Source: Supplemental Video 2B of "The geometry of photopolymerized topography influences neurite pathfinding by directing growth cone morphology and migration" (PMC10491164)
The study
The authors make methacrylate surfaces with shallow, slope-edged channels that run straight or zigzag at set angles, and test how regenerating sensory neurites from neonatal mice grow when they meet the turns.

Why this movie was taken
Fixed samples show only one time point, so living neurites were filmed in the channels. The cells are replated dorsal root ganglion neurons from p3-5 Pirt-GCaMP3 mice. The neurons express the calcium indicator GCaMP3 and appear bright on grey; the channels are 20 µm wide and their edges show as dark outlines. Filming was planned after about 18 h in culture. If this is part B, the channel of interest is 4 µm deep with 60° turns; part A is 8 µm deep, and the frames alone do not settle which. Single panel. The clock (h:min:s) runs from 00:00:00 to 01:49:40 over 330 frames, about 20 s apart (the methods say 15 s for 1.5 h). Scale bar 20 µm.

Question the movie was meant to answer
How do the neurite shafts and growth cones behave over time in a channel with angled turns?

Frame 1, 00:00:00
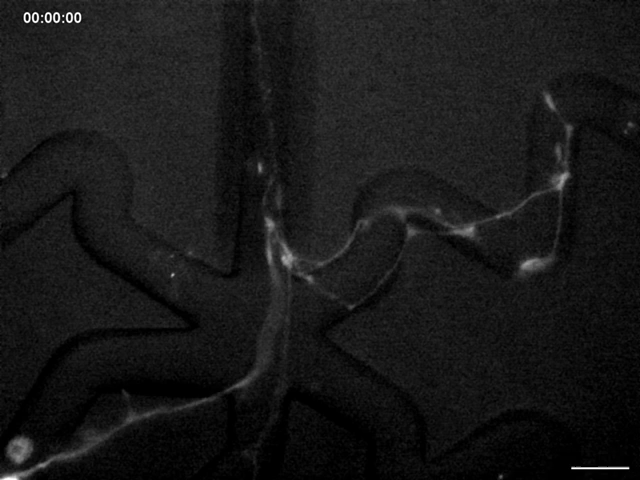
Dorsal root ganglion neurons from newborn mice are regrowing neurites after replating, on a surface whose shallow channels meet at a junction and then zigzag away. A growth cone leads each neurite: actin-driven filopodia and lamellipodia probe the substrate, adhesions give grip, and microtubules consolidate the shaft behind. A shaft under tension tends to straighten between adhesions, so it need not keep the path its tip took. The movie probes whether tips and shafts follow the turns, cut corners or climb the walls. GCaMP3 signal rises with calcium but also with cytoplasmic thickness, so brightness alone does not report activity.

The arbor is already well established. A thick neurite comes from beyond the lower-left of the field, crosses the raised area between channels and bends through the junction toward the straight channel, with a short side process already projecting from it. Near bright branch points, thinner neurites enter the zigzag channel, where two strands separate and reconverge at the first bend's inner side. Farther on, a taut shaft spans toward the next segment's far wall, skirting the inside of the turn, while a branch runs back to a bright swelling at the outer corner, probably a growth cone. Its motility cannot be judged yet.

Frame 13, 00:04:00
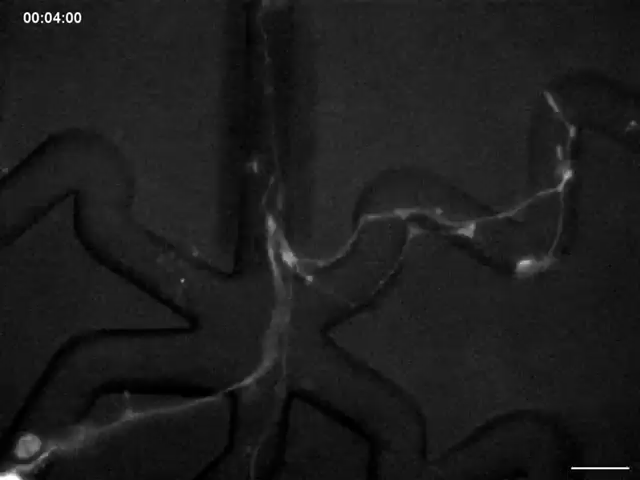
The arbor largely holds its route while its finer parts are remodelled, as expected when consolidated, microtubule-filled shafts keep their adhesions. The taut distal shaft still cuts inside the turn, and the side process on the thick neurite shows no clear net growth.

The clearest change is in the first zigzag segment. The thin strand taking the lower route has faded beyond the branch point, while the upper strand has straightened near the inner side of the bend. Loss of slack under tension could explain the straightening; the fading could reflect thinning or a shift out of focus, and detachment is not shown.

The swelling at the outer corner has changed outline and shifted only slightly. This fits a growth cone probing more than advancing, but four minutes is too short to call it stalled. Near the lower-left, a broad veil along the thick neurite has become more obvious, possibly lamellar membrane. The whole field brightened and dimmed together, substrate included, so this was not a calcium wave.

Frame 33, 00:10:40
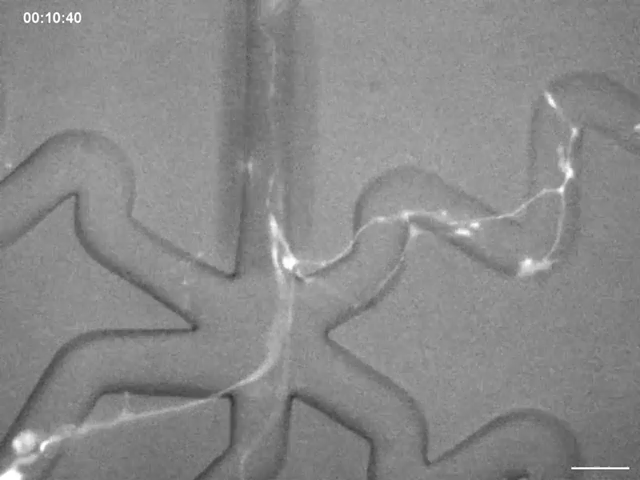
The arbor is holding its position while material redistributes within it; no tip clearly extends into new channel over these minutes. The swelling at the outer corner keeps its place and changes only its outline, so a paused, probing growth cone now seems more likely, though a static varicosity is still possible. The taut shaft spans the inside of the turn as before, with its adhesions apparently holding.

Between those points, the single swelling just past the first bend has resolved into two adjacent bright bodies, and the node at the junction has become rounder and more compact. Cytoplasm or transported organelles gathering in varicosities could do this, as could local membrane retraction; GCaMP3 cannot separate these from a calcium change, especially as the whole field brightened again.

The thin lower strand in the first zigzag segment remains traceable along the channel wall that leads to the bend's inner corner, so its earlier fading was not loss. The thick neurite's side process persists without growing.

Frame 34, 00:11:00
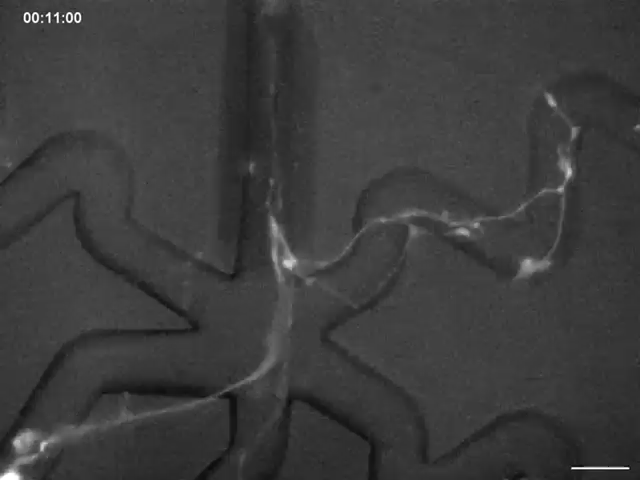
The arbor does essentially nothing new in these 20 seconds. The whole field, bare substrate included, darkens together, so the dimmer neurites do not report a fall in calcium. The taut shaft still spans the inside of the turn, the two bright bodies past the first bend stay put, and the side process on the thick neurite neither extends nor retracts. The swelling at the outer corner looks slightly broader and more angular. A growth cone's lamella can reshape this fast, but the change in contrast could give the same impression.

Against the darker background, the thin lower strand in the first zigzag segment can be followed from near the junction's branch point, straight across the channel floor to the wall that leads to the bend's inner corner, then faintly along that wall. This strengthens the view that its earlier fading was not loss. Its straight crossing suggests a strand under tension, probably anchored near the wall.

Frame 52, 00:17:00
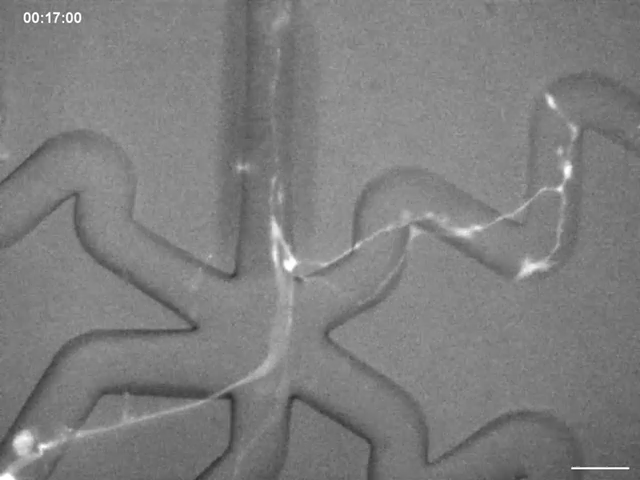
The main neurite in the first zigzag segment is being pulled straight. Its arched stretch toward the first bend has flattened and swung about 5 µm toward the inside of the turn, mostly between minutes 11 and 14, then slowed. Tension along the shaft, probably from actomyosin contraction or pull by structures farther along, could take up this slack if a weak lateral adhesion gave way; no release is directly seen. So a shaft can cut the corner after its route is laid down, without its tip advancing.

Just past the bend, the two bright bodies have drawn slightly closer along the shaft but stay separate, and beyond the second bend a ragged swelling has become more compact, leaving a small bright spot beside it. Membrane retraction would fit the latter. The swelling at the outer corner has grown angular, with pointed edges but no clear advance, favouring a probing growth cone over a static varicosity. The lower strand stays visible along the wall leading to the inner corner, but its crossing of the floor has nearly faded; loss is not proven.

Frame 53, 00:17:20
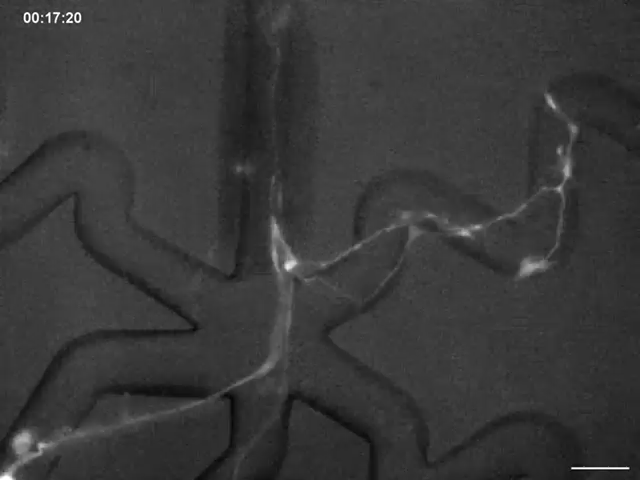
The arbor holds still over these 20 seconds, and the main neurite in the first zigzag segment keeps its straightened course to the inside of the turn. The shaft has not sprung back, so the shortened path seems stable, probably held by adhesions near the bend and beyond. The whole field darkened, bare substrate included, so the dimmer neurites are not evidence of falling calcium.

The lower strand is again continuous from the junction, across the channel floor and along the wall leading to the inner corner, so its apparent fading at 17:00 was poor contrast. The two bodies past the bend are unchanged. At the inner corner of the bend the lower strand widens into a small triangular web, already there before. Such a flare suggests membrane spread and anchored at the edge, though the adhesion itself is unlabelled. The swelling at the outer corner looks blunter but does not advance, which still fits a paused growth cone.

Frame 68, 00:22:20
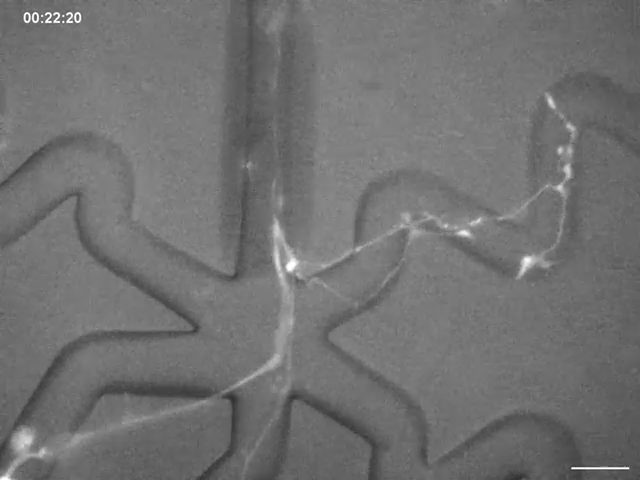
Tension is still reshaping the shafts while the tips make no clear advance. The main neurite in the first zigzag segment has lost its last gentle arch, mostly by minute 20. From the channel edge near the junction it now runs straight to the webbed inner corner, with a small bright body left beside it. The corner probably acts as an anchor, since the strands meet there and it stays put.

Just past this bend, the bright mass has opened into a wavy, beaded strand and a separate strand carrying a compact body. These are probably neighbouring branches that earlier lay close together. Slack remains there despite the taut shaft upstream, so tension is not shared evenly, as expected if adhesions divide it.

The outer-corner swelling has condensed around a bright body with sharp projections, supporting a paused growth cone that is probing.

In the last minute, the thick neurite's bend at the junction sharpened and moved a few micrometres inward, as its lower-left end opened into a loop. Partial release and redistributed tension could explain both, though detachment itself is not seen.

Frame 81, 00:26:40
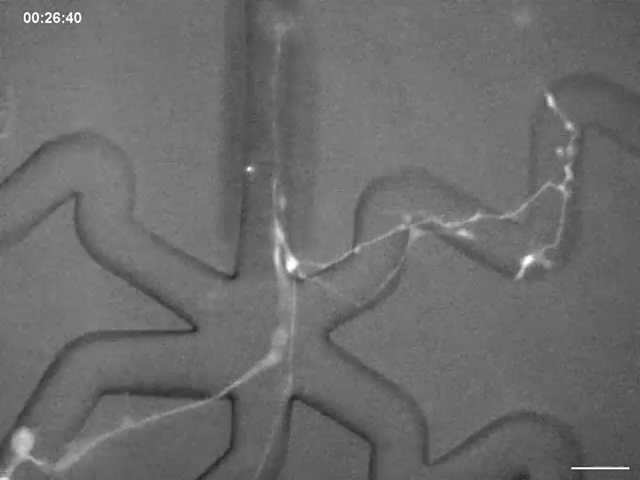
The thick neurite is rearranging along its shaft, while the tips still make no clear advance. At its lower-left end, the arched loop gave way within about a minute to a single strand dipping between the round bright body and the neurite, and that end then swung a few micrometres away from its old line. Slack seems to be redistributing there, so the loop was a passing shape rather than a lasting release.

At the junction bend, the neurite has built a lobed swelling since about minute 24, while the stretch beyond it looks thinner. Cytoplasm or transported cargo probably pooled at the kink, though local contraction could also do this. The thin strand that has run beside it toward the lower channel from the start is straightening too: its stretch within that channel swung about 4 µm toward the side wall, so it now stands clear of the thick neurite. It is therefore a separate neurite or a loosely bundled one, drawn taut independently.

Past the first zigzag bend, the wavy strand has smoothed, so tension is now removing slack there too. The outer-corner swelling keeps its place, still consistent with a paused growth cone.

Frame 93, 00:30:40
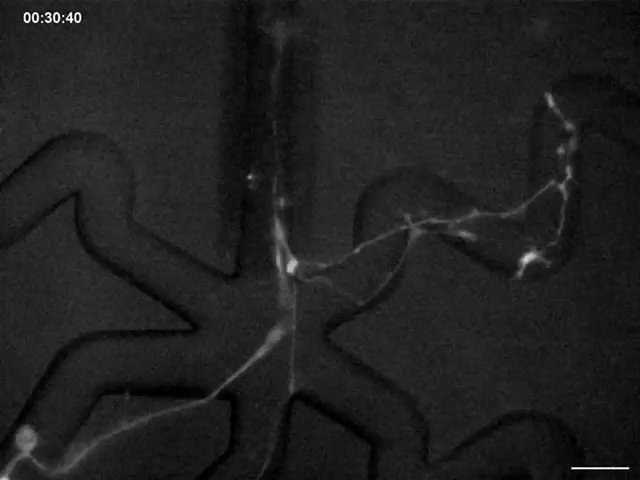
The thick neurite is pulling its junction bend straighter, so tension is now reshaping this larger shaft too. Its kink shifted roughly 5 µm toward the straight channel, mostly in the first two minutes. The shaft now runs straight from the channel edge to a kink at the lobed swelling, beyond which a broad, faint stretch still turns into the straight channel. Contraction or pull from farther along could take up the slack. The contact with the channel edge slid 2-3 µm, so the edge supports the bend without pinning it.

The swelling stretched into a spindle along the shaft, then narrowed slightly, showing that it is a deformable part of the neurite. Slack folded at the kink may therefore have contributed to it, besides the pooled cargo suggested earlier.

Farther out, the distal shaft is starting to leave the inner edge of the second bend, shifting about 1 µm onto the raised surface after minute 28. In the first zigzag segment, the lower strand has become wavy near the junction node in the last minute, perhaps from local loss of tension, while its contact at the wall leading to the inner corner persists. The outer-corner swelling changes its projections without advancing, still fitting a paused growth cone.

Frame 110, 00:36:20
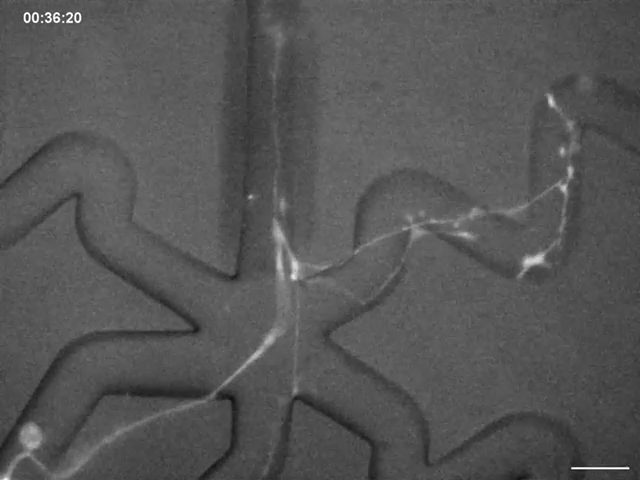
The thick neurite's straightening has slowed, while the distal shaft goes on leaving the channel it once followed. At the inner corner of the second bend the shaft has lifted off the edge and shifted a further 1-2 µm onto the raised wedge between channel segments, as a shaft under tension would if its grip on that edge weakened.

The outer-corner swelling is also remodelling. Around minutes 32 to 34 its arched outline filled in and a free projection beside its stalk shortened. It is now a compact, angular body with a thicker link to its branch, while the point toward the wall stays put. Actin turnover that draws in one process while membrane and cytoplasm gather at the base could do this. The result still fits a paused growth cone that reshapes without gaining ground, and no other tip clearly advances.

The thick neurite keeps its straightened run from the channel edge, and its spindle has slimmed further, probably because the last slack or pooled cargo is spreading along the shaft. The lower strand has lost its waviness near the junction node, so that slackening was brief and its wall contact held. Brightening of the bare substrate too rules out reading this as calcium activity.

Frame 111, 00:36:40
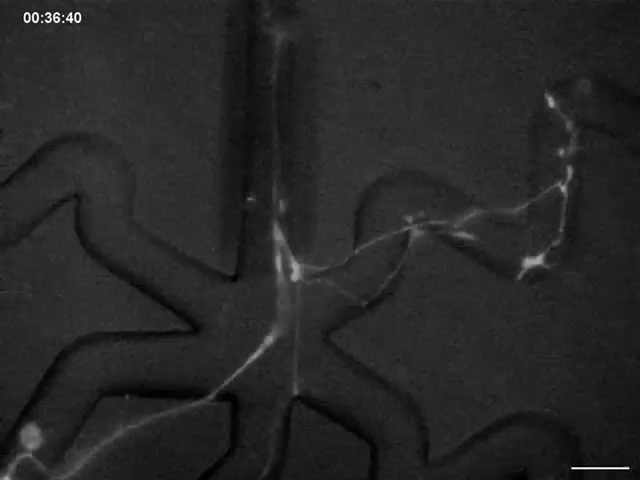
The arbor holds its layout over these 20 seconds, with no tip advancing and no shaft changing course. The main neurite in the first zigzag segment still reaches the webbed inner corner, the distal shaft lies just off the edge of the second bend's inner corner, on the raised wedge, and the thick neurite keeps its straightened run, so whatever adhesions hold these paths have not shifted on this timescale. The outer-corner swelling keeps its compact body and its point toward the wall, as expected of a paused growth cone. The bare substrate darkens too, so the dimmer neurites do not report falling calcium.

The one local difference is just past the first bend, where the swelling and small bead on the strand have become less distinct and the strand looks smoother. Cytoplasm or cargo could be spreading along it, but the contrast change could also hide such faint features. The lower strand is again traceable across the channel floor to the wall leading to the inner corner, so that contact persists.

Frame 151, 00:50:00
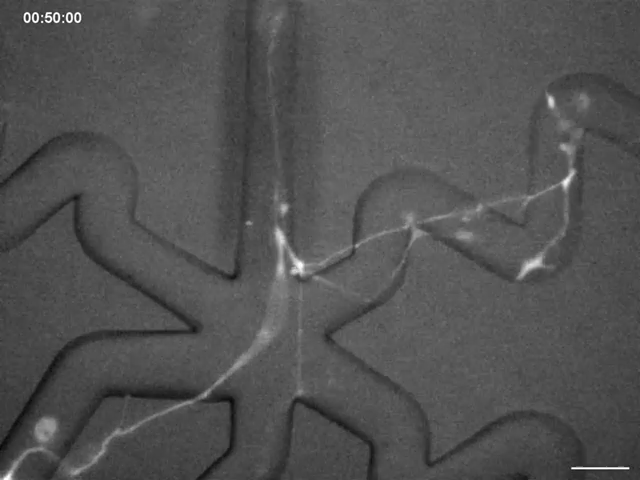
The distal neurite is reorienting across the second turn without any tip clearly advancing. Its shaft, which used to hug the inner corner, has swept 3-4 µm across the raised wedge in these 13 minutes and bared the channel edge. From the webbed inner corner it now runs almost straight to the next branch point, outside the channel for part of its length. Tension shortening a path whose adhesion to the edge has let go would do this. Its beads have shrunk or separated from it. The compact body beside it has dimmed and lies apart, though defocus could hide its connection. Beyond the branch point, the link to the farthest bright spot has faded from about minute 43; breakage is not shown.

Near the junction node, the main neurite has likewise moved about 3 µm off the channel edge onto the raised surface since minute 43, while a bead emerged from the node and was drawn back.

The thick neurite has softened its junction bend, and its spindle has spread into a broader flare, consistent with redistributed cytoplasm. Its crossing of the channel edge has slid about 3 µm. Toward the lower-left, its veil has narrowed into a thin, kinked strand; the old side process still joins the kink to the channel edge, longer now that the shaft has drawn away. The round body nearby drifts about 5 µm.

The outer-corner swelling is slimmer and pointed, but still paused.

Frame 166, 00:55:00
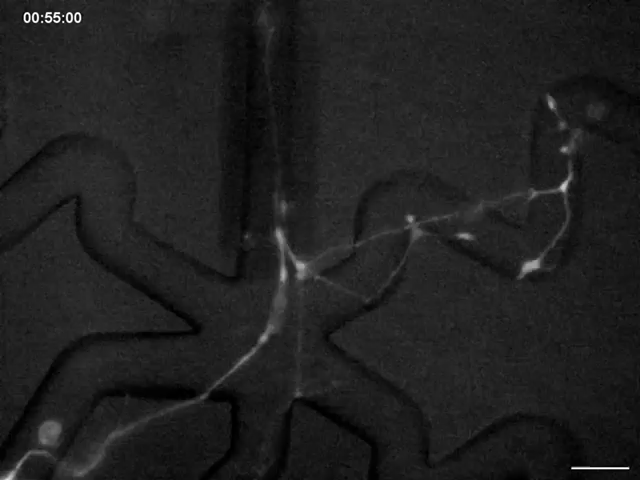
Shafts keep moving sideways onto the raised surface while no tip clearly advances. In the first zigzag segment, the stretch beside the junction node swung another 3 µm away from the channel edge, so it now crosses the raised ground between junction and bend. The distal shaft moved 1-2 µm farther over the wedge. Around minutes 51 to 53, its branch point moved about 2 µm inward, and the shaft gained a kink at a small node just before it, where it drops from the raised wedge into the next segment. The last stretch now runs at a different angle from the rest, so the node probably bears load through contact with that edge, while shortening or an altered balance of pull between branches moved the branch point.

On the thick neurite, the side process still spans to the channel edge, faint in places, with its tip where it was at the start. A fixed tip on a moving shaft suggests an attached tether.

The outer-corner swelling becomes more compact in place, still consistent with a paused growth cone.

The last frame also refocuses deeper: structures in the zigzag sharpen while neurites on the raised area blur. The link to the farthest bright spot and the compact body past the first bend are distinct again, so their earlier fading was not loss, and the "veil" near the lower-left was probably largely defocus.

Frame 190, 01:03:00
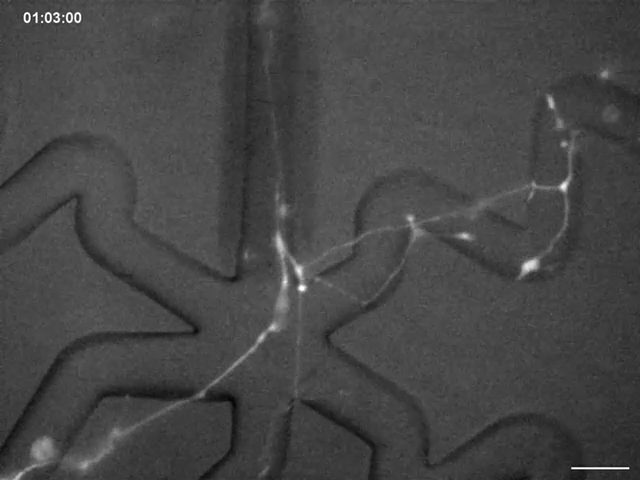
Tension and local reshaping still dominate, with no tip clearly advancing. At the junction node, a bright bead separated between about 56 and 59 minutes, came to rest roughly 6 µm away on the thin strand toward the lower channel, and then stayed there. A packet of cytoplasm or cargo, or a small varicosity, has probably been drawn out of the node; its brightness alone does not show a calcium rise.

The distal shaft moved nearly 2 µm farther over the raised wedge, and the small node before its branch point shifted about 2 µm along the edge of the next segment, levelling the last stretch. The node now bears a short side process. This supports the earlier idea of a side contact at the edge loading the node, though adhesion remains unlabelled. In the first zigzag segment, the neurite stays bowed over the raised surface beside the junction.

The thick neurite has sharpened its kink at the base of the flare and straightened on the raised surface, where the node at the base of its side process is now compact. The arch beside the drifting round body has flattened.

The outer-corner swelling remains in place. The new spot outside the farthest bend drifted in unattached, so it is not a neurite climbing the wall.

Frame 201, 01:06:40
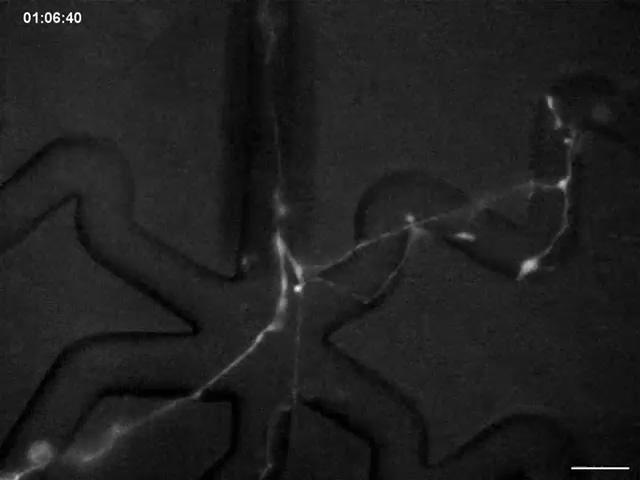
The main neurite in the first zigzag segment swings back into contact with the channel edge. Beside the junction node, its stretch bowed over the raised surface moved about 5 µm toward the channel between about 01:04:30 and 01:06:40, and now lies along the edge it had left, bending there before running on to the webbed inner corner. A sideways hold on the raised surface may have let go, or tension eased and adhesion to the edge recaptured the shaft; neither is labelled. So this shaft's departure from its route was reversible. Elsewhere the arbor mostly holds its layout, with no tip clearly advancing and the distal shaft still crossing the raised wedge.

Near the farthest bend, the small bead beside the terminal branch came to lie on the strand by about 01:04:40, perhaps as the strand swung slightly. The thick neurite's flare looks slimmer, consistent with cytoplasm spreading along the shaft, though the final darkening of the whole field exaggerates this and again says nothing about calcium. The outer-corner swelling stays in place, still resembling a paused growth cone.

The loose spot crossed the farthest bend and disappeared, confirming it was not part of a neurite.

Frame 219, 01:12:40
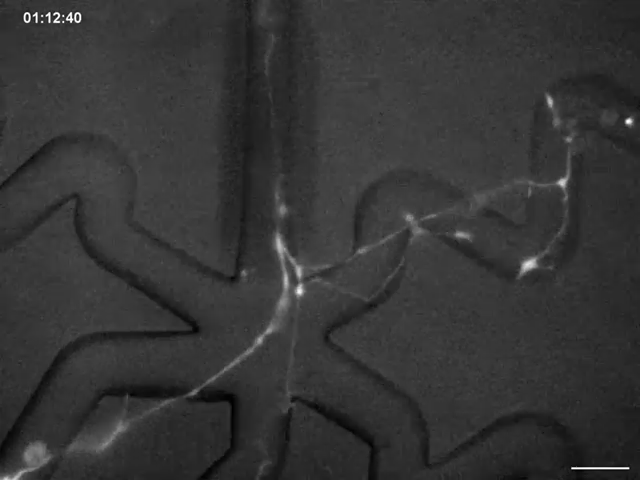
The shafts continue to move sideways while fine processes stay at anchored points, and no main tip clearly advances. In the first zigzag segment, the main neurite stays against the channel edge beside the junction node, and its middle has begun to move 1-2 µm toward the wall that leads to the inner corner; beyond the edge it runs straight to that corner, which still bears load. The distal shaft has swept another 2 µm over the raised wedge, now as a shallow arch between the first bend and its small node, so a straight pull along the shaft is not the whole explanation; a sideways pull or adhesion to the raised surface may contribute.

The thick neurite's kink below the flare has eased into a smooth curve, and its crossing of the channel edge has slid several micrometres, probably as pull along the shaft was redistributed. On the raised surface, its side process remains, about 10 µm long and clearer again by the end, from the small node to the same spot on the channel edge. That persistence suits a tether better than a probing filopodium.

The outer-corner swelling keeps its body in place with a thin projection along the channel floor, away from the wall, more distinct from about 01:10. Protrusion without translocation still fits a live but paused growth cone.

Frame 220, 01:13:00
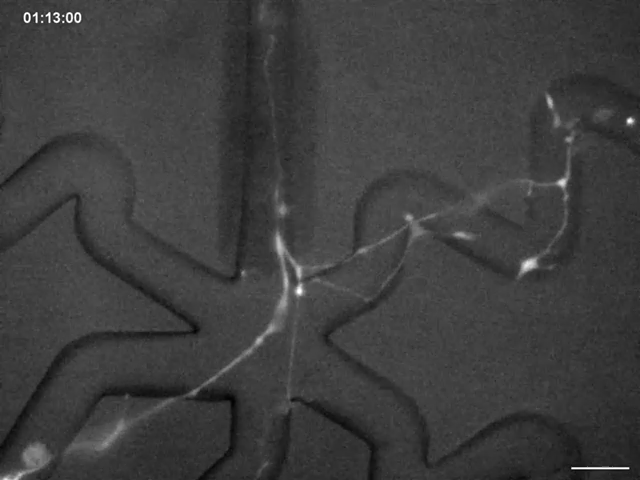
The arbor holds its layout over these 20 seconds, with no tip advancing and no shaft changing course. The main neurite in the first zigzag segment still follows the channel edge beside the junction node and then runs to the webbed inner corner, and the distal shaft still arches over the raised wedge, so both positions are stable on this timescale. The outer-corner swelling keeps its body, its point toward the wall and its thin projection along the channel floor. That projection has therefore lasted beyond a momentary flicker, as a supported filopodium would, yet the body has not followed it, which still fits a paused growth cone.

The short side process on the distal shaft's node looks more clearly joined to the shaft and slightly bent, perhaps flexing as it probes. Near the farthest bend, the terminal branch and its neighbouring strand look sharper while the strand past the first bend blurs, so a small focus shift could explain these differences. The thick neurite's side process is fainter but still traceable to the edge; retraction is not shown.

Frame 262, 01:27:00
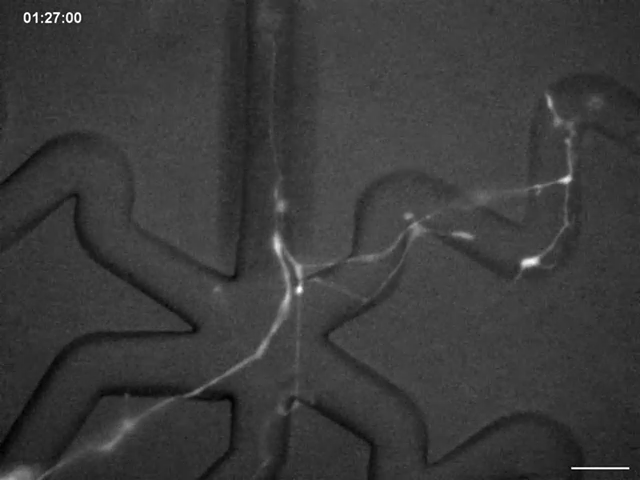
Shafts reverse as well as straighten, and no main tip clearly advances. The distal shaft reached its greatest excursion at about 01:19, arching some 13 µm from the second bend's inner edge over the raised wedge. It then swung back about 4 µm, so by 01:27 it ran almost straight from the first bend to its branch point, which moved about 2 µm outward. Its side process had shortened by about 01:20. Losing a lateral contact would let tension take up that arch, shortening the path without growth.

In the first zigzag segment, the main neurite did the opposite, its middle sagging about 4 µm toward the wall that leads to the inner corner while it stayed held at the webbed corner. The small body there now stands slightly apart. Tension is thus not durable along this shaft; a sideways pull is also possible. The thick neurite's smooth curve sharpened again into a kink, mostly after 01:22, as its flare slimmed.

The thin strand toward the lower channel, which had swung off the corner of the channel edge, moved back 3-4 µm to meet it again, probably catching there. The outer-corner swelling stays put while its supporting branch becomes more angular, consistent with a paused growth cone under load.

